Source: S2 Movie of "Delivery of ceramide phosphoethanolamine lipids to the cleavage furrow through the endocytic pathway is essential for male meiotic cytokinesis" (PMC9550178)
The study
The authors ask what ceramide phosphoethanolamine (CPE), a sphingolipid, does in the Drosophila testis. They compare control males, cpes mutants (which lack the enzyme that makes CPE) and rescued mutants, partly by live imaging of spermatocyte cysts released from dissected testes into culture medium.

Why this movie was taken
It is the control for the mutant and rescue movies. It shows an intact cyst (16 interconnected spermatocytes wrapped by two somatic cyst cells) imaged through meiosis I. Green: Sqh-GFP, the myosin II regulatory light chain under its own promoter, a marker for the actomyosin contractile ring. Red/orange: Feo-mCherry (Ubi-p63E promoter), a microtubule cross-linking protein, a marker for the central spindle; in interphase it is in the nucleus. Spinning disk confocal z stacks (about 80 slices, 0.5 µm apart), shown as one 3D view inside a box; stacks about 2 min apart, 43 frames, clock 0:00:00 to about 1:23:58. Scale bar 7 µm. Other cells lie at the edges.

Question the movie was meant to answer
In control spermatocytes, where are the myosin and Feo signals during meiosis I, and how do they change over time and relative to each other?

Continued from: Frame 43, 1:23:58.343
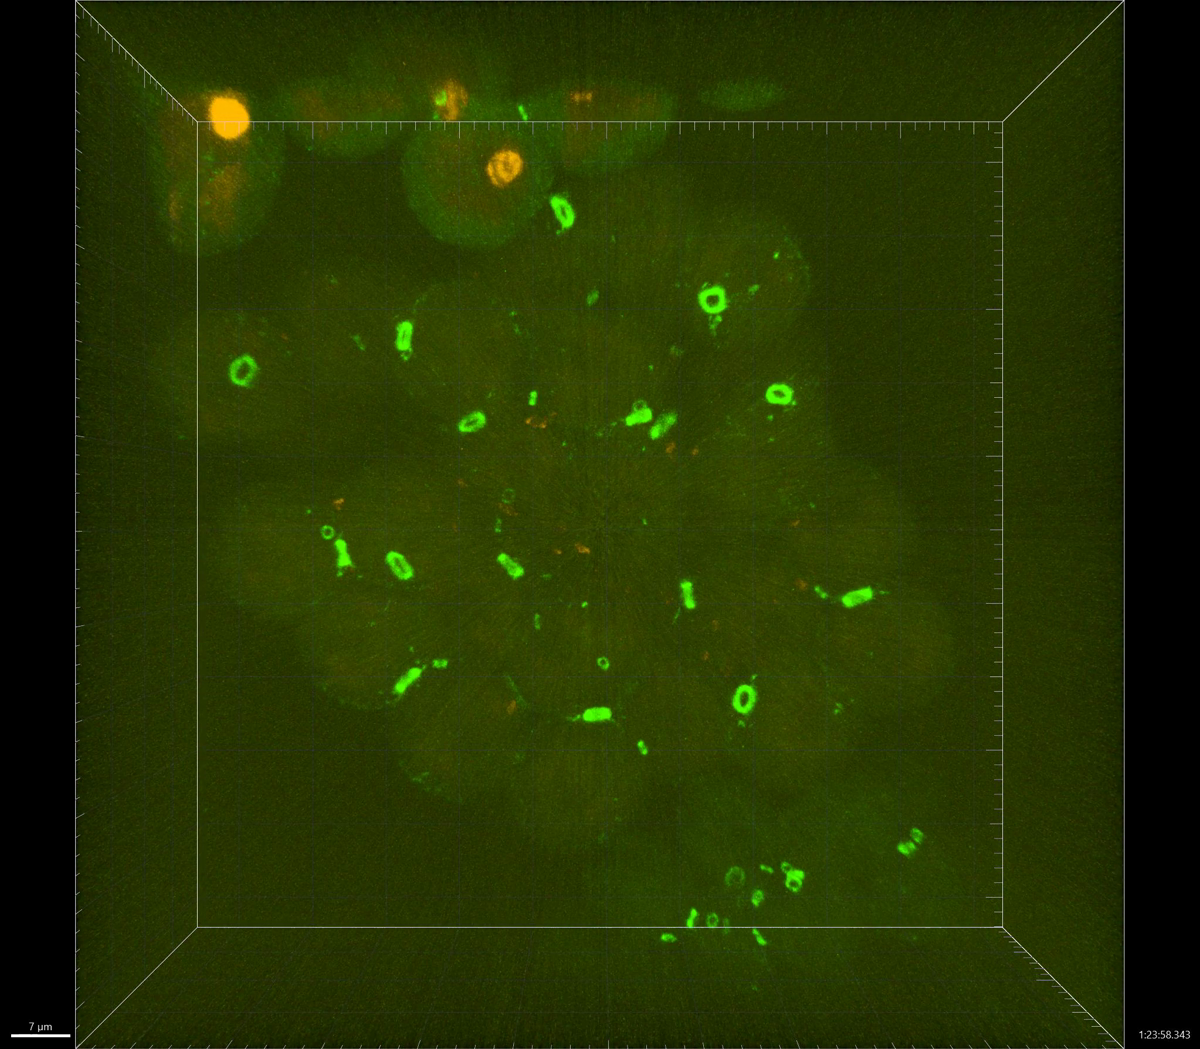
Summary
Sixteen sister spermatocytes carry out meiosis I in a loosely coordinated wave and end with what are almost certainly new ring canals rather than sealed divisions. By 12 minutes, they release Feo from their nuclei, and cortical myosin II disperses, presumably as Cdk1 activity rises. At about 24 minutes, the cell that emptied its nucleus first gathers Feo onto filaments. By 32 minutes, nearly all have Feo bands or discs, probably where antiparallel microtubules overlap in the anaphase central spindle. Myosin returns, in a side-on cell first as a faint strip several micrometres long that tightens by about 36 minutes, when clear rims appear just outside peripheral Feo. The two narrow together from about 36 minutes in the leader and about 40 in most cells, packing Feo inward; rings typically close by about 0.7–1 µm of diameter per minute while wide and slow once small. From about 56 minutes, myosin spreads into ragged collars around shrinking Feo cores. Between about 64 and 78 minutes, Feo leaves the equators, first in the leader and last in the farthest cell. The collars clear, and sixteen myosin rings remain at 84 minutes, stable in size and open where seen face-on. The small older canals never join the constriction.

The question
The movie answers the descriptive question clearly. Before division, myosin lies in cortical patches and old canals, while Feo is nuclear (0:00). Feo then marks a broad equatorial band or disc, visibly ahead of the myosin ring, which forms just outside it (0:32–0:40). The two constrict together (0:40–0:56, well shown at 0:48), with small gaps in a few rings. Later, myosin spreads outward while Feo shrinks inward (1:04), then Feo disappears and ring myosin persists (1:18–1:24). The movie answers mechanism only partly: two-minute sampling and near-saturated Feo limit fine timing and amounts, and order does not prove that Feo recruits myosin. CPE's role needs the companion movies. There, mutant cells still build myosin rings and Feo discs, but many rings stay wide, pull away from shrinking Feo cores and outlast them, whereas rescued cells close to small rings as here. The tight coupling seen in this control is therefore probably what fails without CPE.

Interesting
1. Late in closure, myosin forms spiky collars and strands that mostly clear by 1:18. Rings may shed excess myosin along the furrow membrane, or membrane folds may recruit it anew. I am confident of the spreading, not its source. Photoconverting ring myosin and imaging it with a membrane marker would distinguish these.

2. Cells enter anaphase in nearly the order in which they lost nuclear Feo about 25 minutes earlier, yet the late cell nearly catches up: it is clearly wider at 0:40 but ends at a similar size, because its wide ring closes faster while the early, small ones slow. Shared cytoplasm may spread Cdk1 changes. The order is clear; the cause is a guess. A Cdk1 sensor, with canals blocked or a cell ablated, could test it.

3. Face-on rings stop at about 3–4 µm, over twice the old canals' width, after losing Feo. Meiotic canals may have their own arrest point. I am confident about size, but not about what sets it or whether cytoplasm passes. Septin or anillin knockdown, laser cutting of central spindles and photoactivated-GFP exchange would test this.

